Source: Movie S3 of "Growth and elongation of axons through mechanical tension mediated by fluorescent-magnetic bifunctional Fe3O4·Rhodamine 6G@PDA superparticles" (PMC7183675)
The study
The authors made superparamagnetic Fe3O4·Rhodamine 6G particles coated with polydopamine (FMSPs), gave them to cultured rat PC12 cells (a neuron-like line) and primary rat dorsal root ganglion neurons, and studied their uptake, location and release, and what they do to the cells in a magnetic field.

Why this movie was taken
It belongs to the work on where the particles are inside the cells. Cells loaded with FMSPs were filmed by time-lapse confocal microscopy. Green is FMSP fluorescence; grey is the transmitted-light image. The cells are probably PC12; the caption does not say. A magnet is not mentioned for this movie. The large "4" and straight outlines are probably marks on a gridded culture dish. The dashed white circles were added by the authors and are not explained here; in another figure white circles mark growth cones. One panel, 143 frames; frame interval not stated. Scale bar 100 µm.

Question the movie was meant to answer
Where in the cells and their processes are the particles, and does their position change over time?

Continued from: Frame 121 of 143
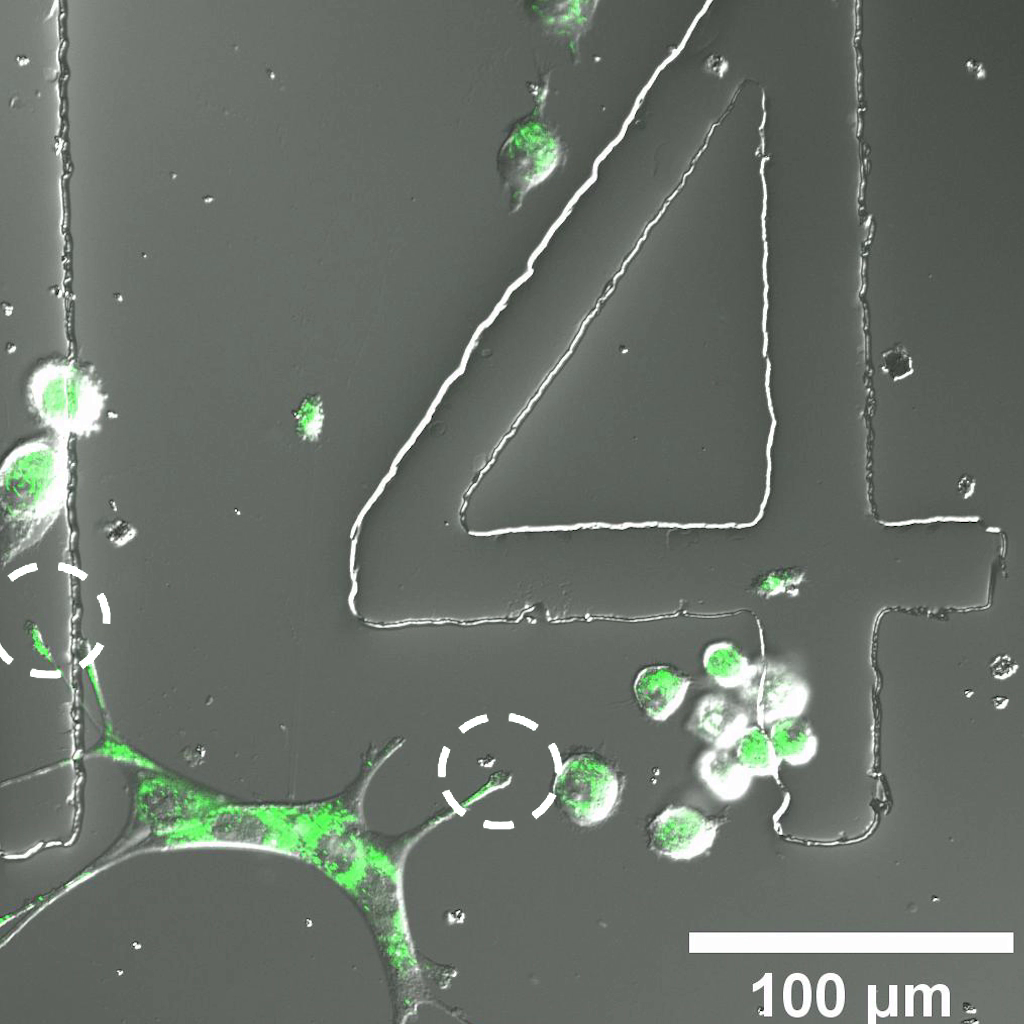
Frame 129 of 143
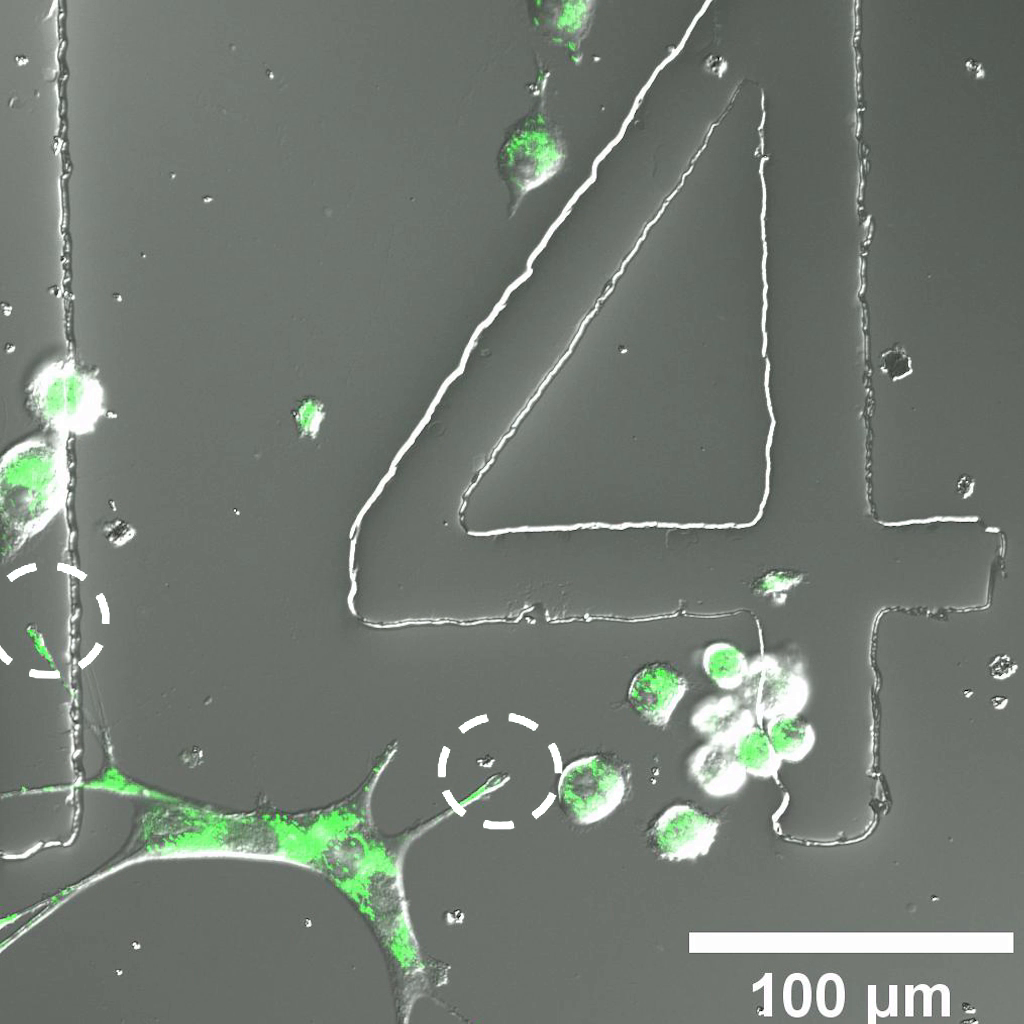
The clump withdraws the inner upper-left neurite, now an uncircled branch beside the circled one, and recovers most of its FMSPs, including the store that had gathered at its end. The branch narrows and shortens only slightly at first, then its end drops quickly after frame 126. By frame 129 a visible length of about 25–30 µm is reduced to a short, dim stub with fine strands above it, probably retraction fibres, and almost no FMSP signal stays behind at the old end. Its adhesions have probably failed, letting actomyosin and stored tension pull cytoplasm back. The corner at its base sinks about 10 µm, fills with FMSPs and lines up with the leftward process, as expected when an upward pull is lost. Bulk retraction explains this particle return without requiring dynein.

The circled neighbour holds its position and its FMSPs, although only fine strands seem to join it to the clump, so its supply route may be failing too. The upper neurite's thread can no longer be traced after about frame 123, and its tip stays loaded and in place. Cargo fate thus depends on how a neurite is lost: retraction returns it, while collapse and rupture strand it. A few spots appear along the leftward process, where delivery or refocusing are both possible.

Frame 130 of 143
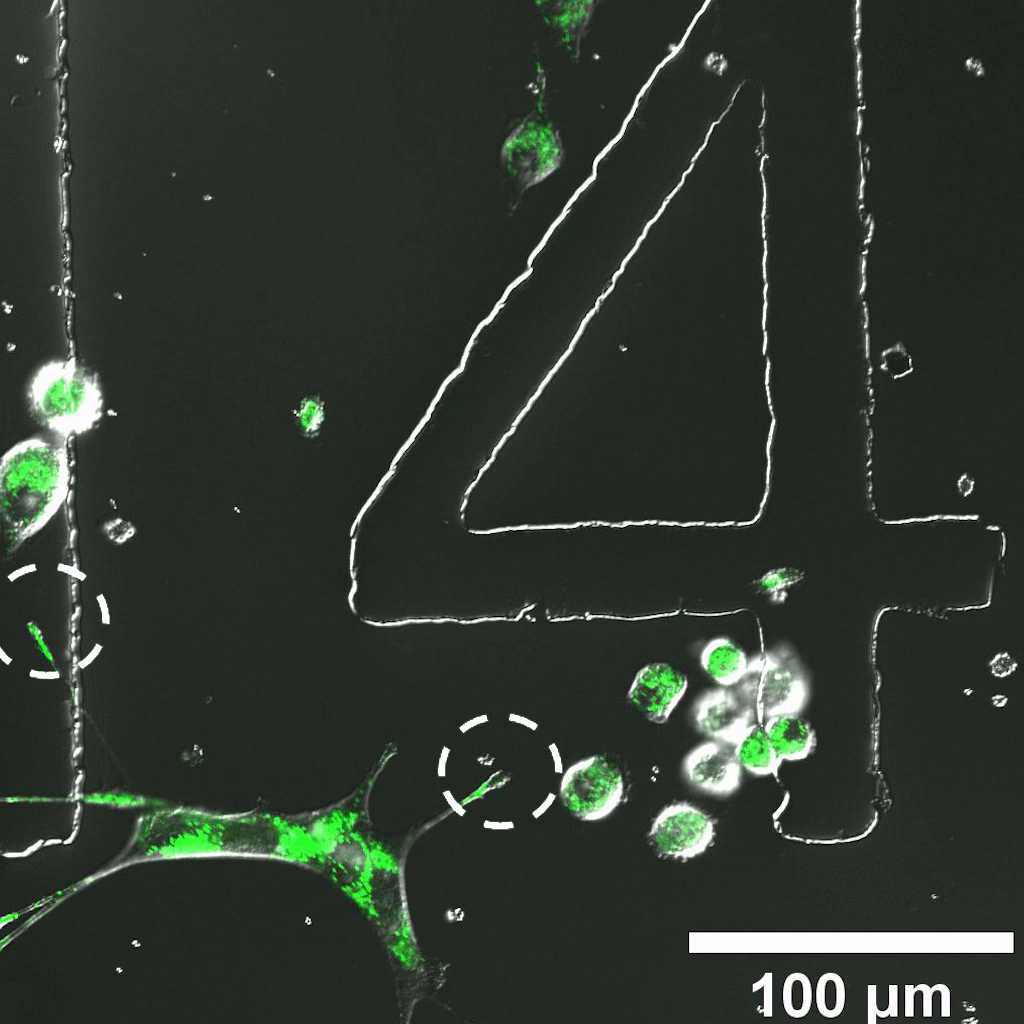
The clump completes its retraction of the uncircled upper-left branch. The short stub left at frame 129 is gone, and the peaked corner beneath it drops another 6 µm or so, into line with the leftward process. The last upward pull has probably been lost, leaving contractile cortex and tension along that process to straighten the edge. FMSPs from the corner now form an elongated patch along this line, so bulk cytoplasm carries them back and reshaping spreads them out. The leftward process also shows more continuous signal, but delivery cannot be separated from the sharper granules that again accompany the abrupt background darkening.

The circled upper-left tip holds its position and its FMSPs, with only a very fine strand toward the clump, so its resupply still looks doubtful. The right growth cone also stays put and loaded. In the rounded group, the lowest loaded cell becomes rounder, keeping short surface spikes, probably through cortical actomyosin contraction, and its particles stay inside.

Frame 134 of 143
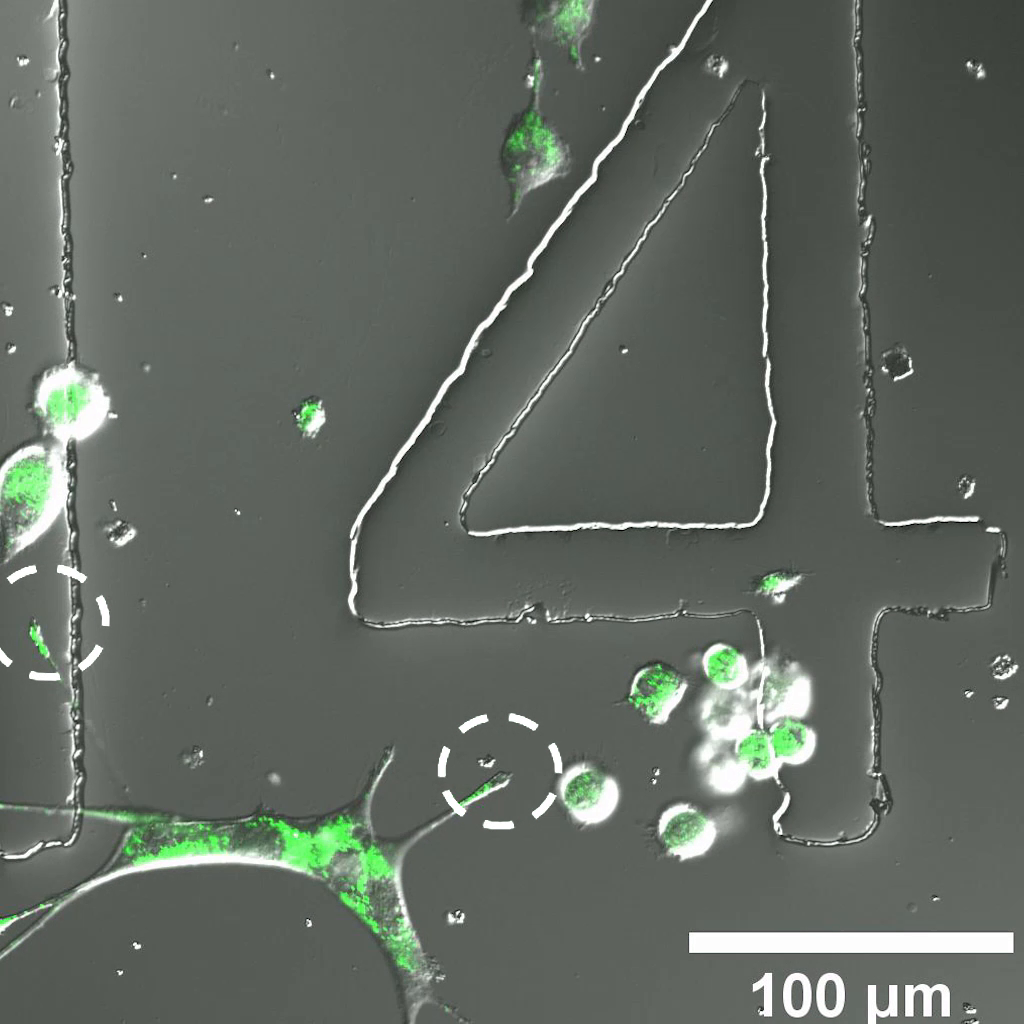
The clump is settling after losing its upper-left branch. Its left-hand cell body shifts about 5 µm into the leftward process, probably pulled by tension there, although active spreading would look the same. FMSPs move with it, and the elongated patch in that process dims and becomes hard to separate from the cell body, so bulk cytoplasmic movement explains this without motors. A focus change, suggested by the brightening background, could add to the dimming.

The right growth cone and nearby stump barely move. The growth cone keeps its FMSPs, while the stump remains nearly free of them despite a continuous shaft, so retention differs between endings. The circled upper-left tip also stays put; its FMSPs look more broken into spots, with only a very faint strand behind them.

The loaded cell facing the right growth cone rounds up by frame 133 and appears thicker, with fine spikes left around it, probably through cortical contraction and weaker adhesion. Mitotic rounding is possible, but no division is visible. Above it, another loaded cell extends a short point that persists from frame 132.

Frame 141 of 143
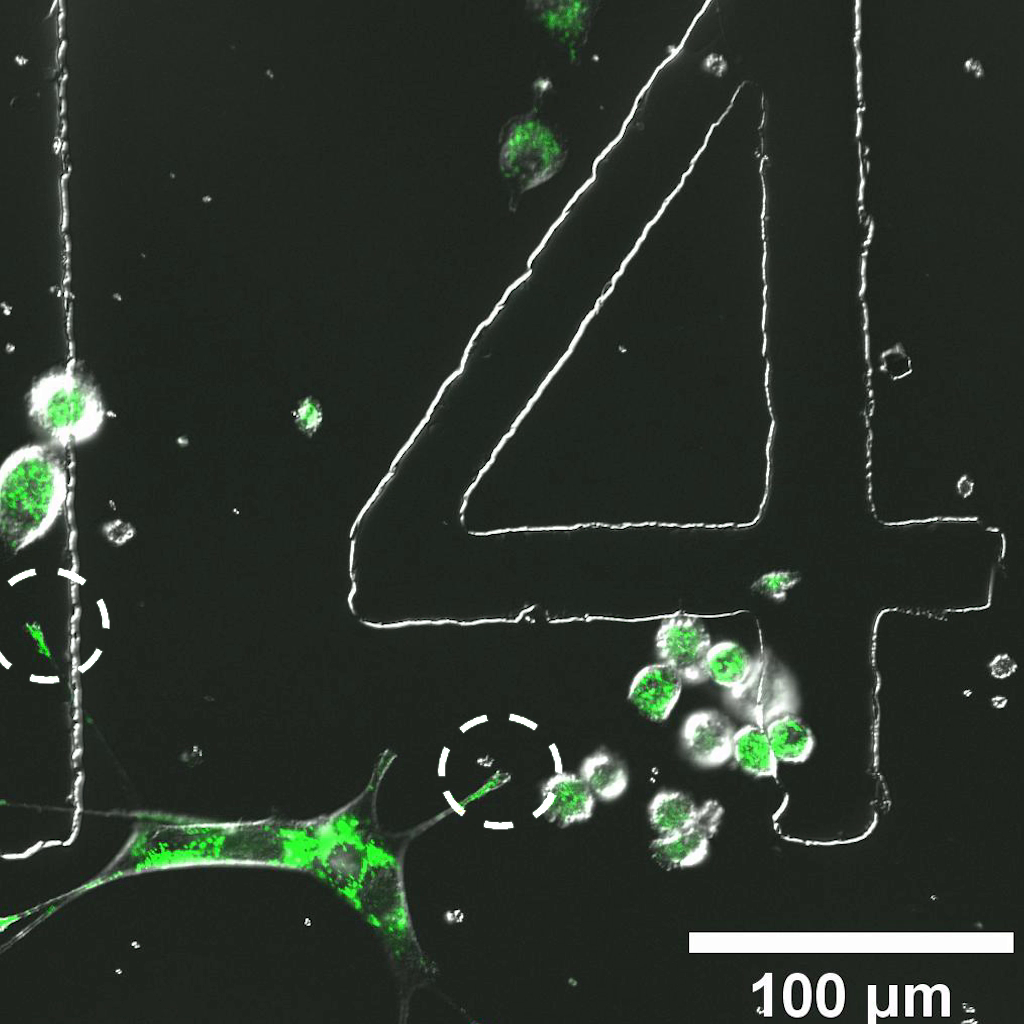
The loaded cell facing the right growth cone has probably divided, so its rounding at frame 134 now looks mitotic rather than simple contraction and weak adhesion. A second, blurred body appears beside it at frame 136. Blebs follow, as is common when the cortex contracts during cytokinesis, and by frame 141 two smaller cells sit side by side. Both carry FMSPs, but the one farther from the growth cone looks dimmer, through unequal sharing or a different focal height. The cell below follows the same sequence: it rounds into a smooth ball by frame 136, then becomes two blebbing lobes at frame 139. That order makes division likely, though a blurred neighbour or a dying cell could mimic it.

In the rounded group, a loaded, spiky cell emerges at the upper edge, probably one that lay out of focus. The upper separate cell's process looks reduced to a strand at frame 141, but this coincides with the abrupt darkening of the transmitted image, so refocusing explains it as well as retraction would.

The clump barely moves and its right growth cone stays loaded. A fine strand carrying an FMSP spot is clearer behind the upper-left tip, so some connection probably survives; the darker background aids its visibility.

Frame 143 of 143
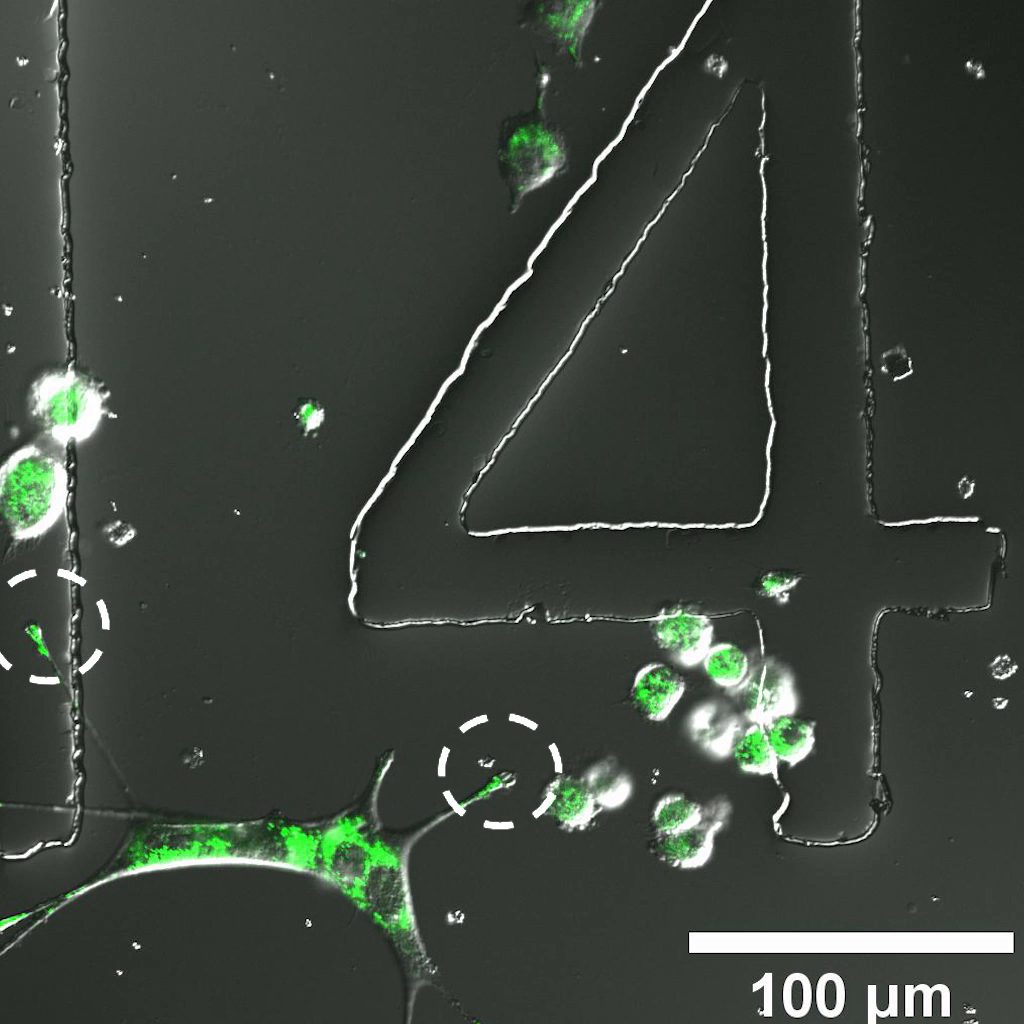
The clump and its growth cones largely hold still in these last frames, so the FMSPs stay concentrated around nuclei and in the right and upper-left tips. A thin strand can now be traced almost continuously from the upper-left tip to the clump, so that neurite is probably still connected, though whether it carries vesicles is unknown. Faint spots in the stump and leftward process fade as the transmitted image brightens at frame 143, so refocusing explains this better than transport.

The lower blebbing pair becomes smoother, with FMSPs in both lobes. This favours division with late-cytokinesis blebs subsiding over death, although a blurred neighbour remains beside it. The daughter farther from the right growth cone blurs and loses its signal, while a previously blurred cell in the rounded group now shows FMSPs. Focal height therefore probably accounts for much of the difference between daughters, and unequal sharing cannot be inferred.

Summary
Neuron-like cells, probably PC12, hold FMSPs throughout the cytoplasm, mostly around particle-poor nuclei, as expected for endosomal or lysosomal cargo. The particles travel as cells move, divide and remodel their neurites, and also along neurite shafts. Times are frame numbers, since the interval is unknown.

In frames 1–62 the clump contracts and moves toward a thick anchoring process while loaded growth cones hold or advance, so neurites lengthen and thin. From frame 70 it moves back toward its trailing neurites. The long neurite's shaft collapses to a thread at frames 72–73 (lost after about 84) and the upper neurite's at 116–117 (lost after about 123), leaving FMSP-loaded tips stranded. The inner upper-left neurite instead retracts (frames 121–130), returning most of its particles to the cell body. Adhesion and actomyosin tension therefore probably decide where much of the cargo goes.

Loaded cells also divide: clearly at frames 5, 46, 48 and 68, probably at 136 and 139. Both daughters carry particles. By frame 143 the clump is nearly still, with its right and upper-left tips loaded.

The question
The movie largely answers this. FMSPs concentrate in cell bodies and neurite bases, with sparser spots along shafts and distinct clusters in many tips (frames 1, 70, 111, 143). They are not in every ending: the splayed stump stays nearly empty.

Position changes in bulk, through migration, division and retraction (frames 5, 129), and also along shafts. In the upper neurite, single FMSP spots run outward, one by about 30 µm (frames 64–76), and inward by 15 to more than 20 µm (94–99, 101–109), while the base or neighbouring spots stay nearly still. Earlier, spots move outward while a bulge on the same shaft is carried inward (39–46). This bidirectional, independent motion makes motor-driven vesicle transport likely, though no organelle, motor or microtubule marker is present and each spot may hold many particles. The inner upper-left neurite's end also fills as its shaft clears (88–95), then gives its store back when it retracts.

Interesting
1. The long neurite's stranded tip stays loaded and keeps changing its projections for about 70 frames after its shaft collapses, although it shortens from roughly 20 to 14 µm. The upper tip stays in place and rounds up from 17 to 11 µm. Local actin and energy supplies could sustain protrusion without a nucleus. Confidence: good for identity, moderate for activity. Test: laser-cut neurites, with actin and calcium reporters.

2. Both lost neurites fail the same way: the shaft collapses within a frame or two to a thread that outlasts it by about 7–11 frames. Cytoskeletal retraction inside a membrane tether could strand cargo before rupture. Confidence: moderate. Test: film tubulin and membrane markers together, and apply blebbistatin to reduce contraction.

3. The stump's splayed, advancing ending stays almost free of FMSPs (frames 76–99), while older tips stay loaded. PC12 neurites end either in plain growth cones or in terminals that include a vesicle-rich varicosity (PMC2629561), so loaded and empty endings may be these two types, or accumulation may simply need time. Confidence: good for the difference, low for its cause. Test: track lysosomes, microtubules and FMSPs with a varicosity marker in new and old endings.

